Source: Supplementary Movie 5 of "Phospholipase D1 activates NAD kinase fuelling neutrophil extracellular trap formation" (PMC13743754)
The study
The authors use primary human blood neutrophils to ask how membrane lipids and the enzymes that make them relate to neutrophil activation, including the release of neutrophil extracellular traps (NETs, webs of decondensed chromatin). Phospholipase D1 (PLD1) makes the lipid phosphatidic acid.

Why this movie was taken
It is one of five live movies (unstimulated; PMA alone; DPI, an NADPH oxidase inhibitor, then PMA; pan-PLD inhibitor then PMA; PLD1 inhibitor then PMA). Here neutrophils were pre-treated with a PLD1 inhibitor and then stimulated with PMA, a protein kinase C activator (elsewhere in the paper: 1 µM inhibitor for 30 min, then 50 nM PMA). Blue is Hoechst 33342, which labels DNA; the grey image appears to be transmitted light. Confocal time lapse over 4 hours, 100 frames, about 2.4 min apart if evenly spaced; no clock is printed. Scale bar 10 µm. Two donors are listed; the frames show a single panel, and which donor it shows is not stated.

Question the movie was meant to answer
What happens to the DNA and shape of PMA-stimulated neutrophils over 4 hours when PLD1 is inhibited?

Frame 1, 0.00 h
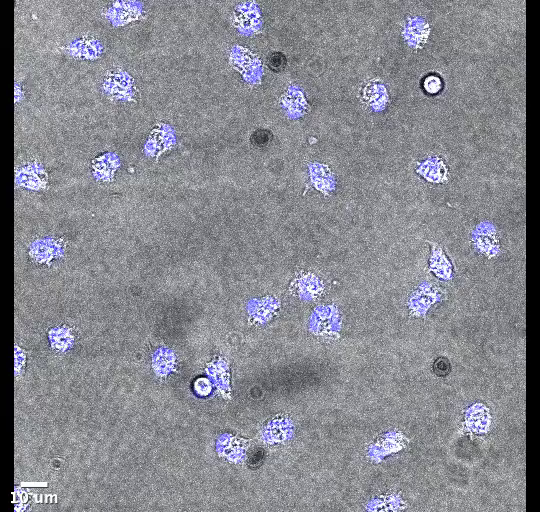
These are primary human neutrophils, short-lived blood cells with a lobed nucleus and a cytoplasm packed with granules. From other work, PMA bypasses surface receptors and activates protein kinase C, which drives NADPH oxidase assembly. The resulting oxidants help release granule proteases such as elastase, which reach the nucleus and cleave histones. Chromatin then loses its lobes, swells, fills the cell and escapes as a NET when the nuclear envelope and plasma membrane fail. Protein kinase C also activates PLD1, which makes phosphatidic acid from phosphatidylcholine. This lipid can support oxidase assembly, granule fusion and membrane remodelling, so blocking PLD1 tests whether the route from PMA to NETs depends on it.

At this first time point the cells appear intact and attached. They are about 10–15 µm across, with granular interiors, and several are elongated or carry thin tails and ragged margins, consistent with adhesion and active cytoskeleton. In the companion unstimulated movie neutrophils stay round and fixed for four hours, so these spread cells have probably already responded to PMA, although a direct inhibitor effect is possible. Hoechst-labelled DNA stays within the cell outlines, with no extracellular clouds or strands. It overlaps much of each cell body and granule texture breaks it up, so lobes cannot be resolved and early decondensation cannot be judged. The small, smooth, DNA-poor spheres are probably contaminating red cells or debris.

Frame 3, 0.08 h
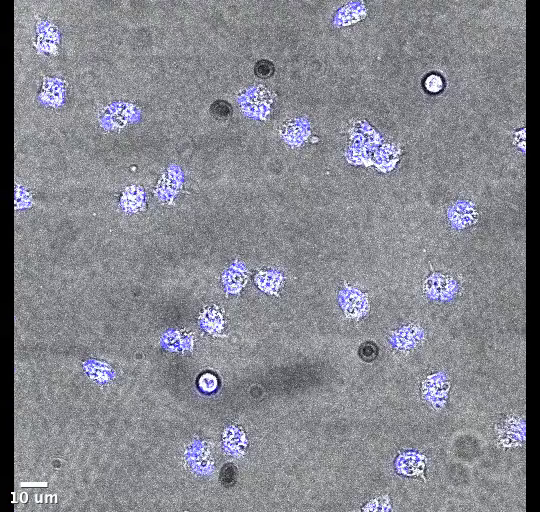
The neutrophils are crawling actively, so five minutes in, the cytoskeleton and adhesion machinery still work with PLD1 inhibited. Cells leave their starting places in different directions and trade rounded outlines for elongated or tailed ones, while the refractile spheres stay put. Some small dark spheres drift, so fluid flow may add a little displacement, but flow would not explain the shape changes. Movement between frames often approaches or exceeds a cell length, so many individual tracks are uncertain.

In the upper part of the field, cells that were separate at the start now touch in a cluster of two or three. This could be a chance encounter between fast crawlers or attraction through released signals such as leukotriene B4; the images cannot tell which.

DNA remains inside the cell outlines, with no clear swelling or release. In the companion movie with PMA alone, neutrophils are already spread and almost immobile at this time, shifting under 1 µm per 2.4 min step. Crawling therefore sets these inhibitor-treated cells apart from the start, although a single field and possible donor differences limit that comparison.

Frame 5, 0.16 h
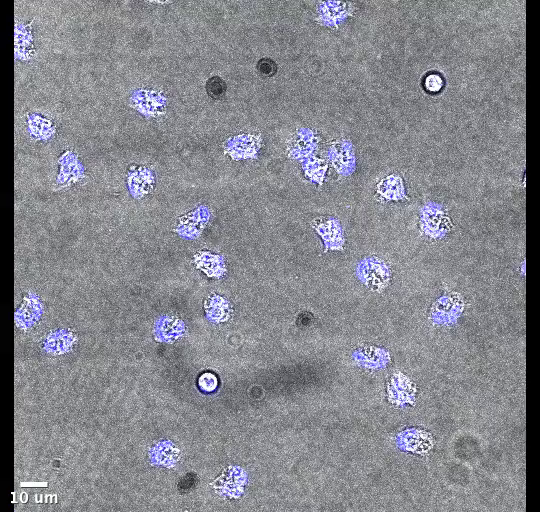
The neutrophils keep crawling and trading partners, so ten minutes in, their contacts are brief rather than a lasting aggregation. The upper cluster opens into three separable cells. One then appears to move off, while the other two close up with a neighbour that had been outside the group. A second pair touches and parts within about five minutes. This favours chance encounters, although weak attraction cannot be excluded.

One cell in the middle of the field, if matched correctly, covers about 13–15 µm per 2.4 min step, roughly 6 µm/min, within the range known for crawling neutrophils. Actin assembly, adhesion turnover and rear contraction are therefore probably working despite PLD1 inhibition, although these frames do not show how completely the enzyme is blocked.

Several cells carry Hoechst-labelled DNA to one side and a granular region on the other. This may reflect front–rear polarity, but movement between channel exposures could produce the same offset. No DNA swelling or release is evident.

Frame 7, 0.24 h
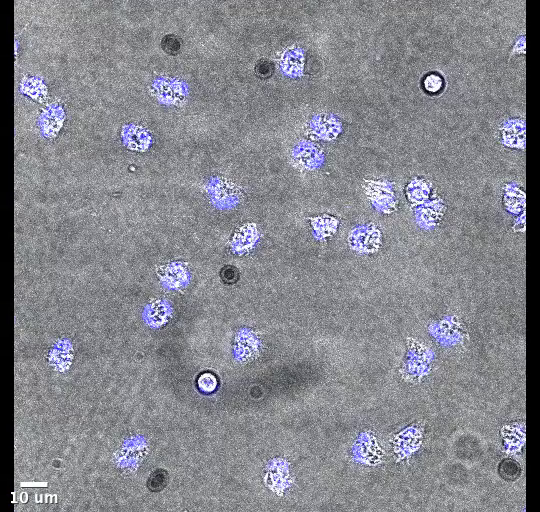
PLD1-inhibited neutrophils are still crawling a quarter of an hour in, and the mobile state shows no obvious decline. One cell just left of the upper cluster, if matched correctly, travels about 9–10 µm in each 2.4 min step, roughly 4 µm/min. Nearby dark spheres drift another way, so flow alone cannot carry it. Several cells show fine streaks or a pointed tail on one side, probably retraction fibres stretched as the rear detaches.

Contacts vary in length, which tempers my earlier reading that they are simply brief. A mid-field pair touches and separates, while the upper pair and one to its right appear to stay close across consecutive frames with little displacement. Transient adhesion or crowding could explain this; a growing swarm is not evident.

Hoechst-labelled DNA remains inside the cells, often to one side, with no sustained swelling or release. This is too early to say whether PLD1 inhibition alters NET formation.

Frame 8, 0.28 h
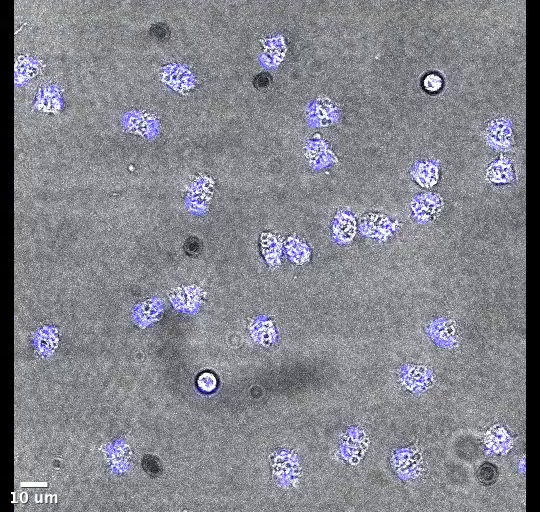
The neutrophils are still crawling and exchanging neighbours, and the contacts that seemed more lasting in my last note now loosen. The upper pair separates by a clear gap, and the pair to its right also opens up. Meanwhile two mid-field cells, if matched correctly, approach from opposite sides, covering about 10 and 13 µm in 2.4 min, and end up touching. Another two close up beside them. Because the number of contacts does not visibly grow, random encounters with reversible adhesion explain this better than a swarm. A nearby dark sphere drifts opposite to one converging cell, so simple bulk flow is unlikely to carry the cells together.

The lower cell of the separating pair rests against a small bright sphere. A sphere has sat at that spot since the first frame, before this cell arrived, so it is probably a particle on the substrate rather than a bleb. A few cells show round, vacuole-like profiles among their granules, also tentative. Hoechst-labelled DNA stays within the cells, without sustained swelling or release.

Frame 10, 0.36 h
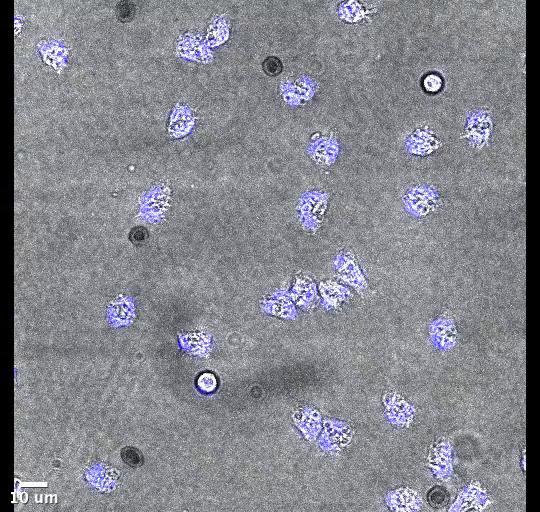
The PMA-treated, PLD1-inhibited neutrophils are still highly motile, and several now gather into the largest group so far. If matched correctly, the two adjacent mid-field pairs loosen first. Three of their members then join a neighbour coming up from below, forming a touching row of four, while the remaining cell moves away. Several converging cells cover roughly 9–12 µm in 2.4 min. Two further pairs close up across both steps, at the top and bottom of the field.

This makes attraction through released signals such as leukotriene B4 more plausible than I allowed, but two right-hand pairs separate meanwhile, so contact-making is not field-wide and chance remains possible.

The slow cell next to the stationary particle stays against it for about five minutes and ends with an oblong outline; the particle belongs to the substrate, so it says nothing about blebbing. Hoechst-labelled DNA stays within the cells, with no release or clear swelling.

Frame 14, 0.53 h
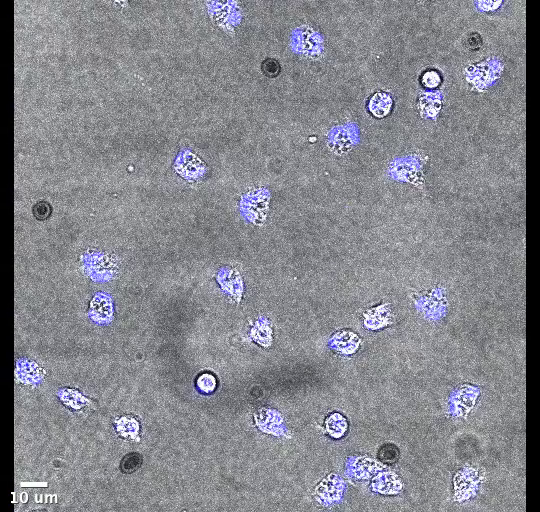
The neutrophils do not hold together: the row of four breaks apart within one 2.4 min step and its members scatter, while a new pair with a close neighbour forms near the bottom. That weakens the attraction I favoured last time and supports reversible encounters between crawling cells.

Behaviour is diverging. Some cells still cross a cell length per step, but three upper mid-field cells cover only about 8–21 µm in ten minutes. In these, Hoechst-labelled DNA faces the direction of travel and granular, vacuole-like cytoplasm trails. Because they are so slow, a delay between channel exposures explains this poorly; stable polarity is likelier, and PMA-driven spreading could contribute. Two other cells become round with dark, refractile rims, probably loosening adhesion.

The bright particle stays in place as its cell leaves, so the neighbouring cell was simply passing it. DNA remains intracellular; slight swelling cannot be excluded.

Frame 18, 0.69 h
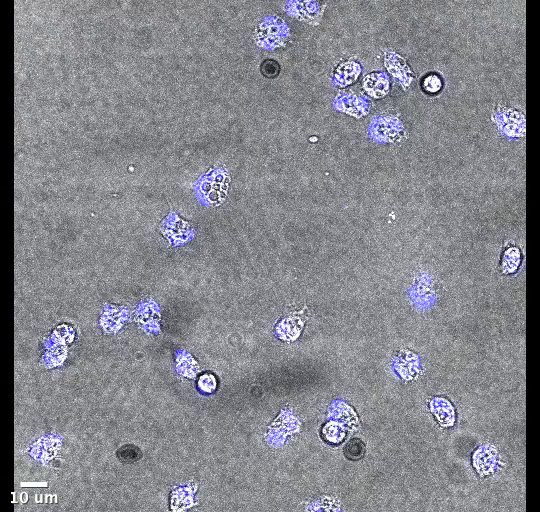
The neutrophils now diverge more clearly: some still crawl a cell length per step, while others slow and change inside. The clearest is one of the slow polarised cells in the upper mid-field. Its steps shorten from about 7 to 2–3 µm as distinct round vacuoles, up to about 3–4 µm across, become resolvable among its granules, with Hoechst-labelled DNA beside them. This firms up the vacuoles I called tentative. PMA is known to cause vacuolation in neutrophils; granule fusion or membrane uptake are possible sources, but a direct inhibitor effect cannot be excluded.

Five upper-right cells converge steadily over ten minutes into a loose group. Four drift one way and a faster fifth arrives from the opposite side, so attraction regains some support. One earlier round, dark-rimmed cell re-spreads here, so its rounding was reversible; the lower one stays round.

A right-hand cell moves only about 6 µm in ten minutes and shows diffuse Hoechst signal with faint granules. Its DNA area stays near 170–185 µm², which favours spreading over decondensation. No DNA release is evident.

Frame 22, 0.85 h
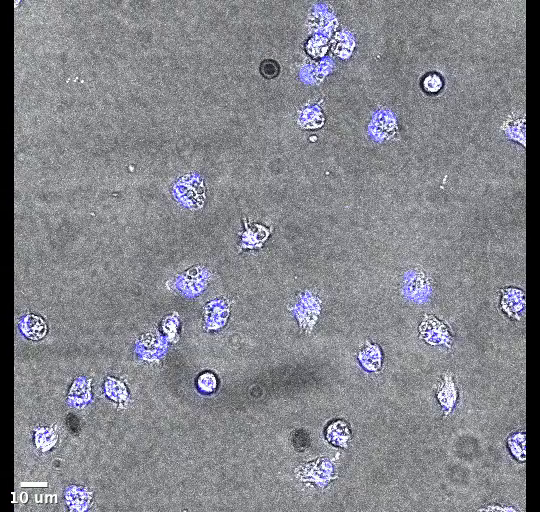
The slow, vacuolated state seems to be spreading while other neutrophils keep migrating. The cell with the prominent vacuoles advances only about 9 µm in ten minutes and still contains them, though less distinctly by the end. A neighbour travels about 20 µm, with a round vacuole becoming clear in its trailing half and Hoechst-labelled DNA ahead. A third, crossing roughly 8–9 µm per step, develops a similar profile among retraction fibres. Vacuolation therefore does not require arrest; endosome or granule fusion probably contributes, but focus affects visibility and PMA and inhibitor effects cannot be separated.

The upper-right group reorganises: several members move away from an almost stationary cell and meet a newcomer, forming a touching cluster of four. A left-hand trio forms and loses a member meanwhile, so contacts remain reversible and attraction unproven.

The diffuse-Hoechst cell stays put without obvious enlargement, which favours spreading over progressive decondensation for now. No DNA release is visible.

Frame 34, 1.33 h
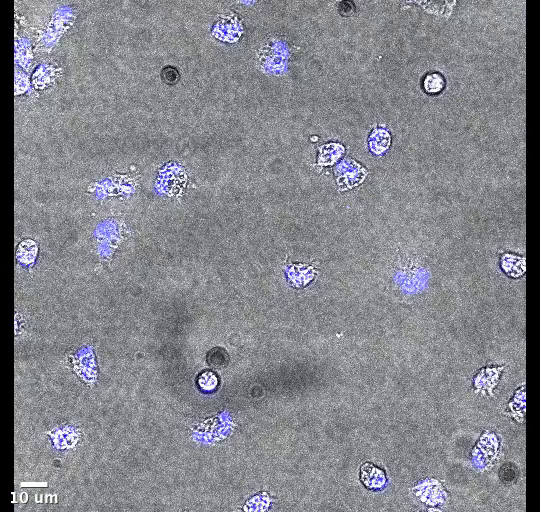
The population is separating into slow, nearly anchored neutrophils and others that still crawl a cell length per step. Four or so slow cells are now scattered through the field: one left of centre, which is the cell with the prominent vacuoles, creeps only about 7–8 µm in 29 minutes, still granular, while one in the upper right ends rounder and more compact. Progressive PMA-driven adhesion probably contributes.

The slow state is reversible. A second vacuolated cell, if matched correctly, lingers, then crawls off at roughly 2 µm/min as its vacuoles become indistinct, so vacuolation need not commit a cell to death.

The right-hand diffuse-Hoechst cell loses most of its granule contrast, and its smoother signal now shows a notched, lobed nucleus in a flattened cell. Its DNA area stays near 180 µm², so thinning by spreading, perhaps with degranulation, explains this better than decondensation.

Another cell crawls against a rounded, refractile cell, then leaves it behind, its Hoechst signal in two patches around granular cytoplasm, probably separated nuclear lobes. A lower cluster of four disperses within five minutes. No DNA release is visible.

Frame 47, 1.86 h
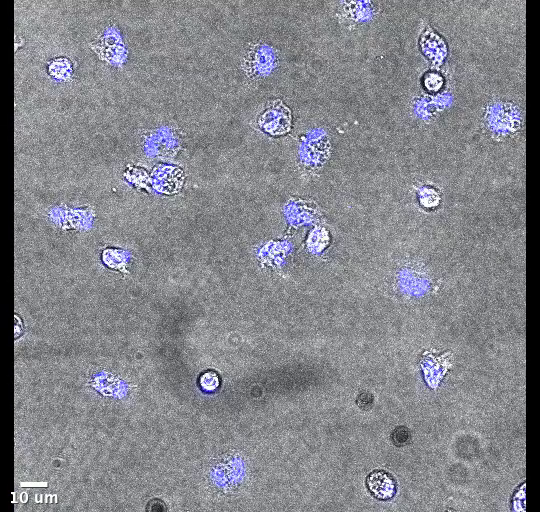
More PLD1-inhibited neutrophils are anchoring: about half of the matched cells still shift more than 4 µm per 2.4 min step, against about four-fifths in the first half hour. The granular cell left of centre barely moves in 32 minutes as motile neighbours pass or touch it, so loss of migration is cell by cell rather than a field-wide stop. Two upper mid-field cells become almost stationary over the last 15 minutes, and a lower cell slows as it loses granule contrast and its Hoechst signal turns diffuse. PMA-driven adhesion and spreading, probably with some degranulation, would explain this; early chromatin decondensation remains possible.

The original diffuse-Hoechst cell stays intact and similar in size, even when a crawling cell briefly overlaps it. Its lack of further swelling weakens steady progression toward rupture.

Two neutrophils come to rest against the refractile upper-right cell, one for about ten minutes. They may be probing a compromised cell, though chance contact is possible.

No DNA release is visible. In the companion movie with PMA alone, chromatin began swelling to fill whole cells during this same interval, and another study saw PMA-induced NETs from about 90 minutes [PMC5529471]. Chromatin here is therefore already behind that time course, although two fields cannot rule out donor differences.

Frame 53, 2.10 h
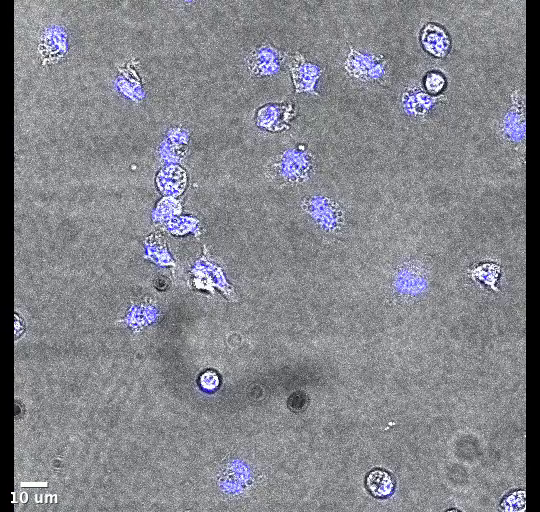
Motile neutrophils now gather around the anchored granular cell left of centre, the strongest local convergence so far. Over about ten minutes, cells approach from the left, right and below at roughly 5–9 µm per step, if matched correctly. They form a touching chain of four with several more close beneath, while the anchored cell moves only 1–2 µm. Arrival from several sides makes attraction, perhaps through leukotriene B4 or a distressed cell, more likely than I previously allowed, though contacts have dissolved before. One member rounds up, then meets a spread neighbour and appears to overlap it; engulfment cannot be concluded.

One neutrophil remains against the refractile upper-right cell throughout, whereas its partner detaches and rounds, so contact there is selective but not irreversible.

Two upper mid-field cells stay nearly fixed; one throws out ragged protrusions, so arrest of migration has not stopped its cytoskeleton. The diffuse-Hoechst cell shows no clear enlargement, and no DNA release is visible just past two hours.

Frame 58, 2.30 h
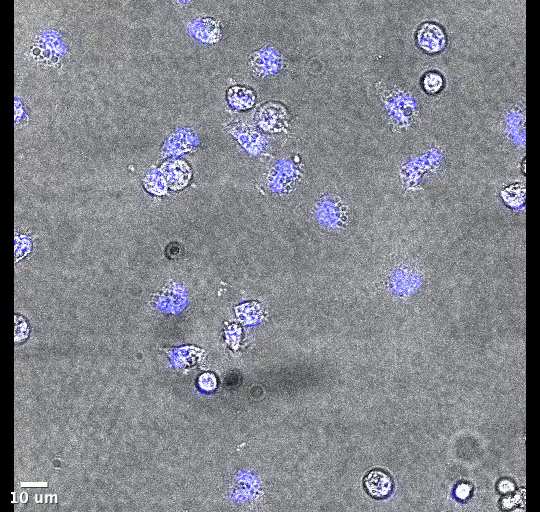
The gathering proves transient: PLD1-inhibited neutrophils pack together, then crawl apart, so adhesion stays reversible past two hours. Four cells beneath the anchored granular cell compress into a tight pile within about five minutes, open into four distinct cells, and scatter. The overlap I noted was therefore stacking, not lasting engulfment, and sustained swarming looks less likely. The neutrophil against the refractile upper-right cell also leaves, briefly joins a neighbour and separates, which weakens the selective contact I suggested.

One contact persists: a neutrophil slides around the anchored cell from below to its side. The ragged upper mid-field cell rounds into a similar compact, granular form for about ten minutes, and a cell from the former chain crawls up to it. Local signals or adhesive surfaces may retain visitors.

Several slow, spread cells, including one at upper left, show distinct round vacuoles beside their Hoechst-labelled DNA, extending the vacuolated state. The diffuse-Hoechst cell does not enlarge, and no DNA release is visible.

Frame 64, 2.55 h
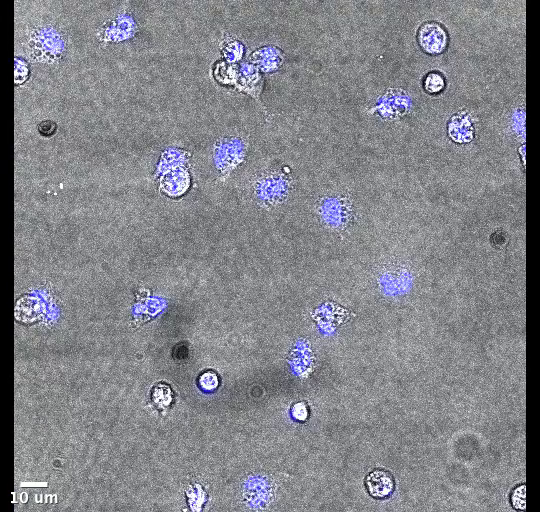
Spread or rounded neutrophils can still change shape and move two and a half hours in. The clearest is the compact upper mid-field cell, which had stayed within a few micrometres for more than half an hour. It spreads again and moves roughly 17 µm, trailing a thin tail, to join a touching group of four around a nearly stationary neighbour. A crawler lay against it as it left, so it may have been partly pulled. In the lower left, a cell that had crawled out of the recent pile flattens, nearly stops for about ten minutes, then contracts into a compact, ragged form and shifts about 9 µm, with sharper, patchy DNA. Some diffuse Hoechst signal therefore reflects flattening or focus rather than committed decondensation, which fits the right-hand cell too; it stays intact and similar in size.

Beside the anchored granular cell, its visitor stretches away, then shortens and slides round to the top, still in contact, suggesting firm adhesion.

The upper-left cell gains a honeycomb of vacuoles while barely moving, so membrane-compartment swelling or fusion is probably continuing. No DNA release is visible.

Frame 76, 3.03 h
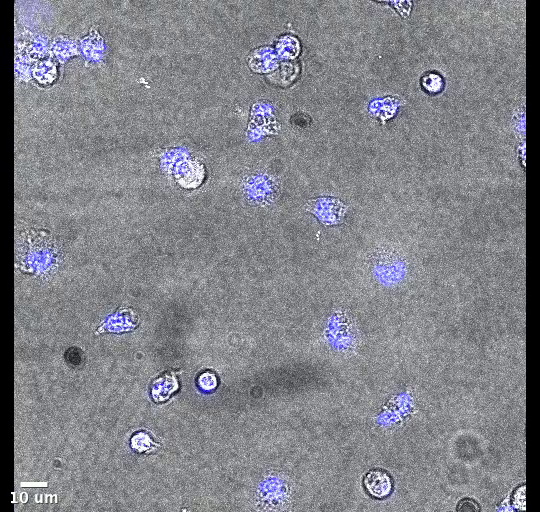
Two cells at the left margin probably lyse, the first candidates for chromatin loss, as most other neutrophils stop. At the upper-left edge, a smooth Hoechst haze about a cell wide first shows at 2.71 h, is complete by about 2.8 h, then holds its size without a clear cell outline. It resembles the pale chromatin of ruptured cells in the PMA-alone movie, so a lysed cell or early NET is likely, although the frame edge cuts it off. Several neutrophils, including probably the vacuolated one, gather beside it; damage signals could attract them. Lower on that edge, a rounded cell resting on a spread one loses its refractile rim within one 2.4 min step near 2.99 h and leaves a flat, blebbed remnant. This suggests membrane failure, though abrupt spreading is possible.

Only about one matched cell in eight now shifts more than 4 µm per step, against about a third around 2.4 h. Yet a crawler reaches the large refractile upper-right cell, which then leaves its long-held place, and the two move out of view together, suggesting firm adhesion and traction. The anchored granular cell's visitor slides down its side and back while that cell shifts about 6 µm and ends paler, from lysis or a focus change.

The right-hand diffuse-Hoechst cell still does not swell, and most DNA remains intracellular at three hours.

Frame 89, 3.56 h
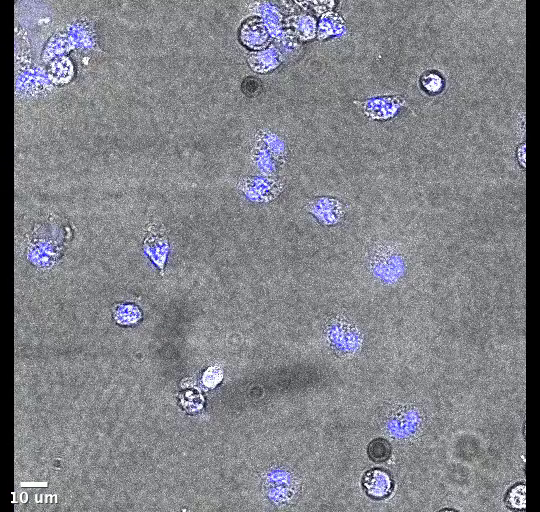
PLD1-inhibited neutrophils are mostly fixed after three hours, but a few still grip and move other cells. The anchored granular cell regains its dark rim and granule contrast within five minutes, so its pale view reflected focus or lifting, not lysis. Its adherent visitor then appears to tow it about 50 µm over 25 minutes into the upper trio, shifting position around it on the way. With arrivals at the upper edge, they pile up by 3.56 h. Firm adhesion plus actin-based traction would explain this, and attraction to damaged cells may contribute. Another crawler touches a rounded neighbour, then leaves it behind.

The collapsed cell at the left edge now shows as a faint, smooth Hoechst patch beside its neighbour's intact nucleus, with blebs and a dark crescent at its rim, which supports lysis. In the upper trio, the pale member, whose Hoechst signal had come and gone with focus, shrinks to a vesicular remnant near 3.31 h, probably another failing cell. A rounded cell near the lower-right edge keeps its rim while its DNA becomes a smoother single patch of about 100 µm², up from about 80, possibly early decondensation.

Many spread, vacuolated cells remain nearly fixed, and the right-hand diffuse-Hoechst cell does not swell. The upper-left haze does not spread. Death is thus limited to a few cells, with no fibrous NET.

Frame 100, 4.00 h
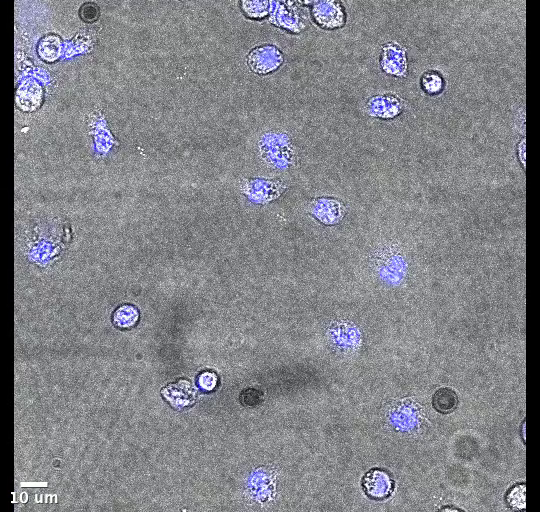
PLD1-inhibited neutrophils reach four hours largely immobile but with compact DNA in most cells, and no unmistakable NET has formed. Only about one matched cell in fourteen now shifts more than 4 µm per 2.4 min step. The main exception is a left-hand cell that crawls about 49 µm in 27 minutes, roughly 2 µm/min, changing shape as it goes. Its ragged granular cytoplasm generally leads and its Hoechst-labelled DNA trails, the more usual neutrophil polarity, so the DNA-forward arrangement I described early on is not general. The upper pile loosens: one rounded cell stays behind, its DNA a single smooth mass, while others shift to the edge and another crawls away to the right. Together with the lower-right rounded cell, whose DNA also stays smooth, this may be late, partial decondensation. Below the crawler, a nearly fixed cell becomes ragged, then rounds up with a dark rim, probably through contraction and weaker adhesion.

The right-hand diffuse-Hoechst cell keeps a lobed nucleus of about 195 µm². The upper-left haze and the left-edge remnant do not expand. In the companion movie with PMA alone, swollen chromatin fills most cells by this time, so this outcome fits PLD1 supporting NETosis; donor variation, incomplete inhibition and off-target effects remain possible.

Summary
PMA activates protein kinase C. In other work this drives oxidant production, protease action on chromatin and NET release; it also activates PLD1, whose product, phosphatidic acid, supports oxidase assembly and membrane remodelling. With PLD1 inhibited, the neutrophils first crawled at typically about 3 µm/min, some at 4–6 µm/min, forming brief contacts. From about 0.5 h some slowed and spread, and round vacuoles became distinct by 0.7–0.85 h. The population then arrested gradually: about four-fifths of matched cells shifted more than 4 µm per 2.4 min step at first, half by 1.3–1.8 h, about one in eight after 2.6 h and very few in the last half hour. Arrest was not always final: a compact upper mid-field cell moved again around 2.5 h, perhaps pulled, and a crawler apparently towed the anchored, formerly vacuolated cell between 3.1 and 3.6 h. A few cells probably died: a Hoechst haze appeared at the upper-left edge from 2.71 h, a rounded left-edge cell collapsed near 2.99 h, and a pale cell in the upper trio shrank to a remnant near 3.3 h. Most DNA stayed intracellular to 4.0 h.

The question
Neutrophils went from polarised crawling (0.00–0.28 h) to mostly fixed spread, vacuolated and rounded forms by 4.00 h. Their Hoechst-labelled DNA mostly remained within cell outlines and kept its area, with no unmistakable NET. The right-hand cell still had a lobed nucleus at 4.00 h, while two rounded cells had smooth, single DNA masses, perhaps partly decondensed. In the companion movie with PMA alone, cells were spread and nearly immobile from the start, chromatin began swelling at about 1.3–1.6 h, and it filled most cells by 4 h. Unstimulated cells stayed round and fixed. The contrast fits PLD1 inhibition delaying or limiting NETosis. These are single fields, the donors shown are not stated, and cells enter and leave this field, so the size of the effect cannot be fixed. Crawling cells also show that the inhibitor did not leave PMA-treated neutrophils in a resting state.

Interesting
Vacuoles appear in both slow and moving cells (0.85 h) and persist in spread cells at 2.30 h; one vacuolated cell crawled away, while the most vacuolated one anchored and rounded. Similar profiles appear with PMA alone, so PLD1 inhibition is probably not their sole cause. They could be fused granules, swollen endosomes or macropinosomes. Fluid-phase dextran, granule-membrane markers and an inhibitor-only control would test this.

Diffuse Hoechst signal may mark flattening rather than death. The right-hand cell kept its lobes and its DNA area, about 170–200 µm², for over three hours. True failure looked different: a refractile rim vanished within one 2.4 min step, leaving blebs and a faint smooth Hoechst patch. Confidence is moderate, because focus alters the signal. A nuclear-envelope marker and an impermeant DNA dye would separate flattening, decondensation and rupture.

Neutrophils gathered around and apparently towed rounded neighbours (2.1–3.6 h), perhaps responding to damaged cells through leukotriene B4 and gripping them by integrins. Joint movement is fairly clear; attraction is uncertain. Viability dyes, BLT1 or β2-integrin blockade, and comparison of arrivals with randomised tracks would test it.

